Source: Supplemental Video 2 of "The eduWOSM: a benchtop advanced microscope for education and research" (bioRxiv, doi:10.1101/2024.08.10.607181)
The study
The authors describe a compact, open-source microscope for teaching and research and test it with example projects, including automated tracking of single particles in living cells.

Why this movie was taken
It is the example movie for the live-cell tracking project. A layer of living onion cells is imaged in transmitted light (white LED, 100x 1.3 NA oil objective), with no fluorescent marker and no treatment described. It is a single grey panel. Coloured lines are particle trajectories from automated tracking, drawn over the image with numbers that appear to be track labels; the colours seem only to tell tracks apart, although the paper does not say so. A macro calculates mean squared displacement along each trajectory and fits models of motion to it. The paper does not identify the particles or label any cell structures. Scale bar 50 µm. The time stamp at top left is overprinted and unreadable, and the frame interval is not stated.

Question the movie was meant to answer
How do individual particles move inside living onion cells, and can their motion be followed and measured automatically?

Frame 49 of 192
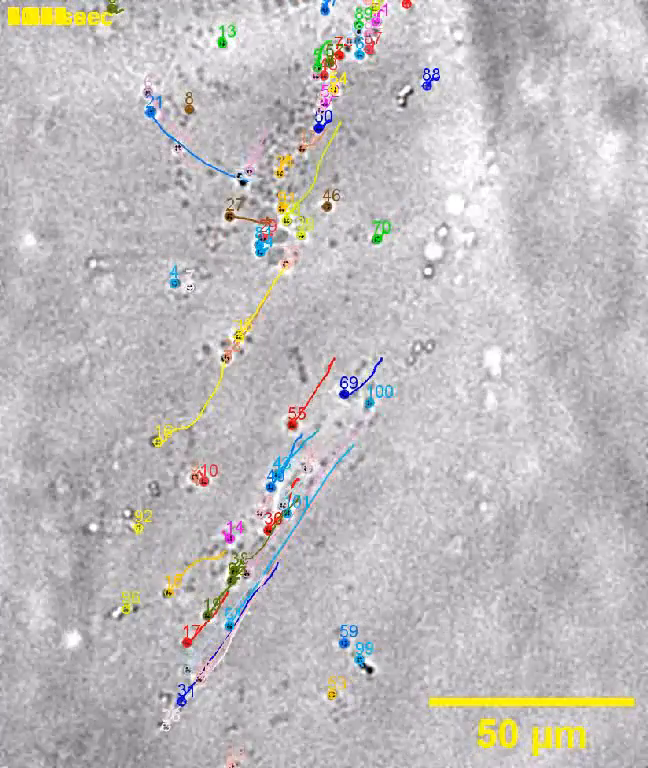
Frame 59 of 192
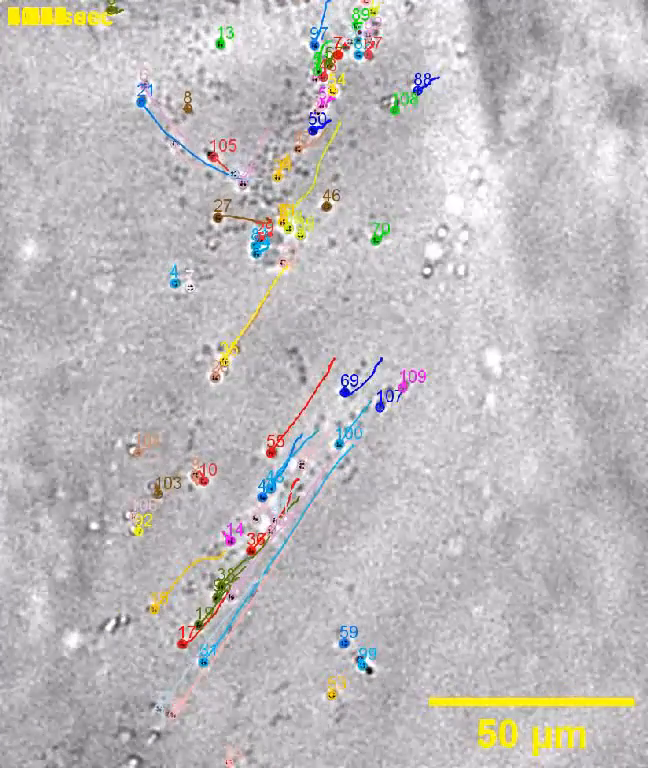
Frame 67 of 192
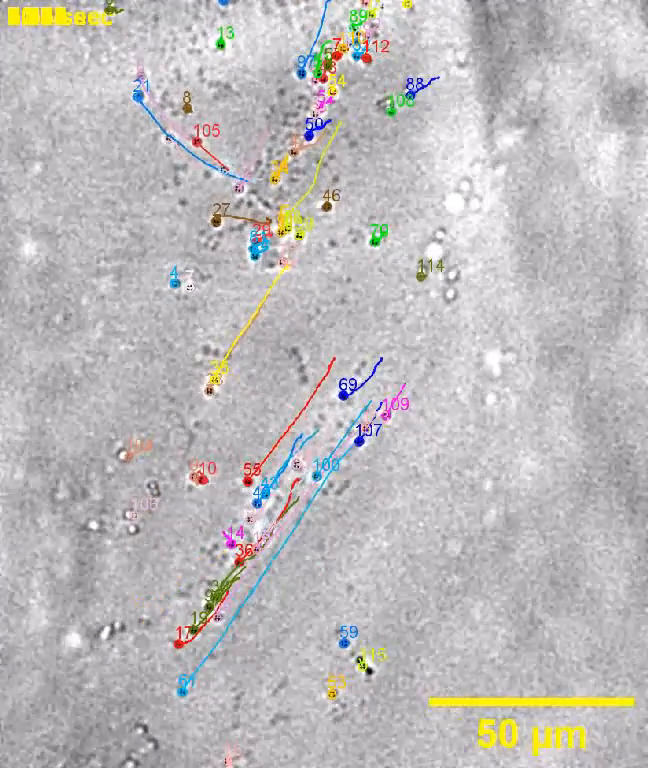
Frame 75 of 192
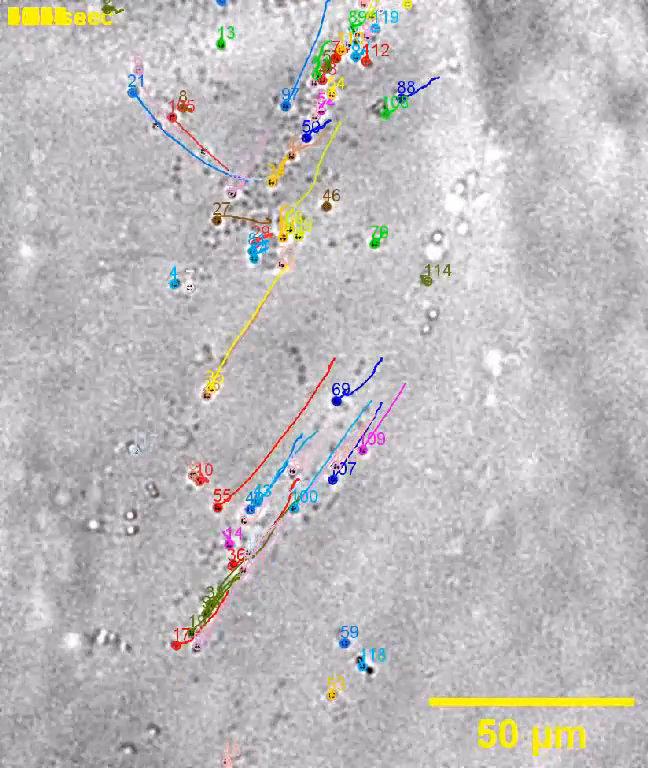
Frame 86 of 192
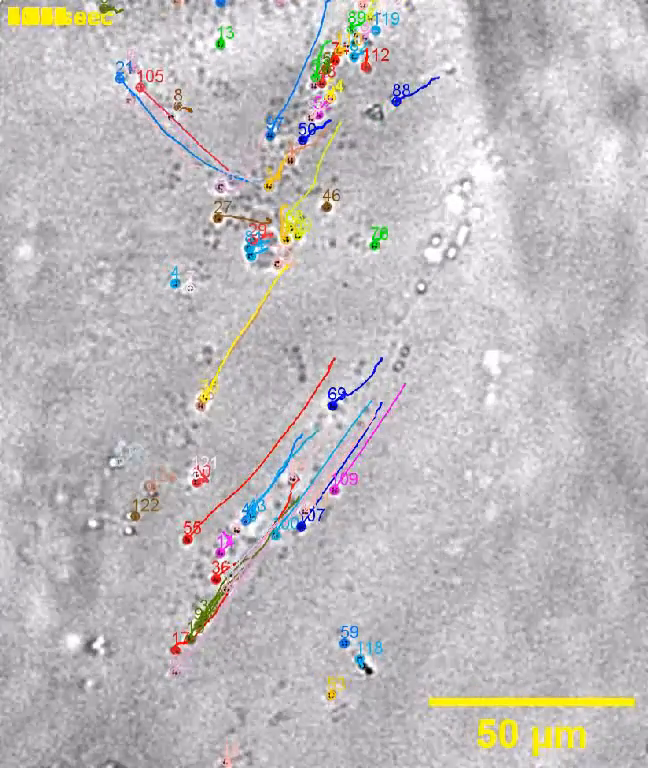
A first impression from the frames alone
Granules pile up behind a stalled leader and become a compact cluster that creeps on together. Seen: granule 17 first pulled ahead of 19, their gap growing from about 4 to about 10 µm by frame 28. Granule 17 then nearly stopped, and 19 closed to about 4 µm by frame 93. Granules 38 and 36 came up behind, and from about frame 120 the site holds a tight group, apparently 6 to 10 dark granules by frames 170-186. The group shifted only about 11 µm between frames 107 and 192, while the neighbouring lane ran near 1 µm per frame. Inference: this resembles a traffic jam or local trap, where transport delivers cargo faster than it is removed. The cause could be an actin bundle ending, a local ER or membrane tether, narrowing cytoplasm, or adhesion between granules. The notes follow the members singly and never describe the cluster. Its count is uncertain because out-of-focus granules may sharpen there.

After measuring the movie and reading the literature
Onion granules slow and bunch together
In one living onion cell three followed granules slowed one after another within about 4 µm and a loose group of about six formed and crept on, but blur doubles the apparent number and at least five other granules passed within about 5 µm, so a traffic jam is not shown.

What could not be tested comes first. Nothing in this movie is labelled, there is no z-stack and no frame interval, and there is one such event in one cell. The cause is therefore open, and the one test that could separate a jam from a slow place was undecided.

Onion epidermal cells carry small granules in streams through thin cytoplasm. The reader saw a granule stall beside the main stream, others pile up behind it, and the pile creep on.

Slowing and bunching are seen. All 3 of 3 members that could be followed slow: 17 from 0.43 to about 0.1 and then 0.03 µm/frame, 19 from 0.36 to about 0.12 and then zero, and 38 from about 0.3 to 0.10. The gap from 17 to 19 grows from 4.9 to 11.2 µm and then closes to about 3 µm. Lane granules nearby mostly keep 0.75-1.03 µm/frame. Stage drift is negligible. The group later moves about 11 µm.

The reader's account needs three corrections. Defocused granules show a bright core and two dark lobes, so counting dark spots about doubles the number; about six is my hand reading. Granule 36 passed by. The group rearranges until about frame 168 and keeps its size only near the end.

Counts also speak against a jam. At least five granules (P, 36, 14, 100, 154) pass within about 3-5 µm; only 100 is measured (2.7 µm away, 0.93 µm/frame), the rest are hand-read. A second stalled granule, P, gathers no queue.

I then compared speed with position along the path of 17. A queue should stall each newcomer further back; a fixed slow place should stall all at one spot. Granules 19 and 38 both fall to 0.09-0.10 µm/frame at 12-14 µm, and 17 slows just beyond, at 14-16 µm. That favours a slow patch and weakens my earlier claim against a fixed place. But 17 had crossed 12-14 µm at 0.40, four times faster, which a constant patch would not predict. A slow patch is the best reading at about 50%; a jam, tethering and adhesion remain possible.

The whole preprint text reports only tracking and motion classes; Fig 3b is a still of this movie, and both supplemental tables concern hardware. The other two movies are of other systems. The nearest paper I opened, PMC13680970, treats how plant organelles affect each other's motion. What remains new is a description of one event, of low interest.

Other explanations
1) Queue or jam behind a stalled leader: 25%. For: 19 stalls 2-4 µm upstream of where 17 slowed, and the gaps close. Against: 38 stalls at the same place as 19, not further back; 19 slows while still 5 µm behind 17; at least 5 granules pass. 
2) Adhesion or a shared tether: 15%. For: near-constant end-to-end length (about 7 µm) in frames 174-192. Against: rearrangement 138-168. 
3) Projection onto a curved cell surface: about 5% as the cause of the stall, since granules that also defocus keep near 1 µm/frame; it does explain the inflated count. 
4) Tracking or display artefact: under 5% for the bunching, because the group is visible in the image without markers; markers do hide and later unmask members.

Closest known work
Nearest opened: PMC13680970 (by keyword). Same: tests whether organelle contacts or flow change the movement of neighbours in acto-myosin streaming in a plant epidermis, and mentions stop-and-go behaviour. Differs: genetic perturbation and population statistics in tobacco; no single bunching event in the passages read. Left as new: only the description of one event in an onion cell. 
PMC13012880 (by keyword): organelle speeds and crowding by cell type; no such event in the passages read. 
PMC3953408 (by keyword): mitochondria turning round on circular actin bundles in root hairs (abstract); nothing on bunching found. 
PMC2504477, PMC3402901, PMC10346980: abstract openings only. 
General knowledge, not tested here: stop-and-go motion and passing aggregation of organelles in plant streaming are long described.

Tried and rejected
My earlier wording that the stall is not at a fixed place was too strong: the speed-versus-position test shows 19 and 38 slowing in the same stretch and 17 in the next. In that test two separately seeded olive tracks merged at frame 74, so they count as one granule (38) and their pre-74 values are not used. First colour tracking lost 17 and jumped for 38; relinked. Dark-spot and bright-core counts rejected as granule counts. One bright-core track locked onto a halo and was dropped. Passage of P, 36, 14 and 154, and all cluster counts and lengths, are hand-read. No speed per second is claimed.

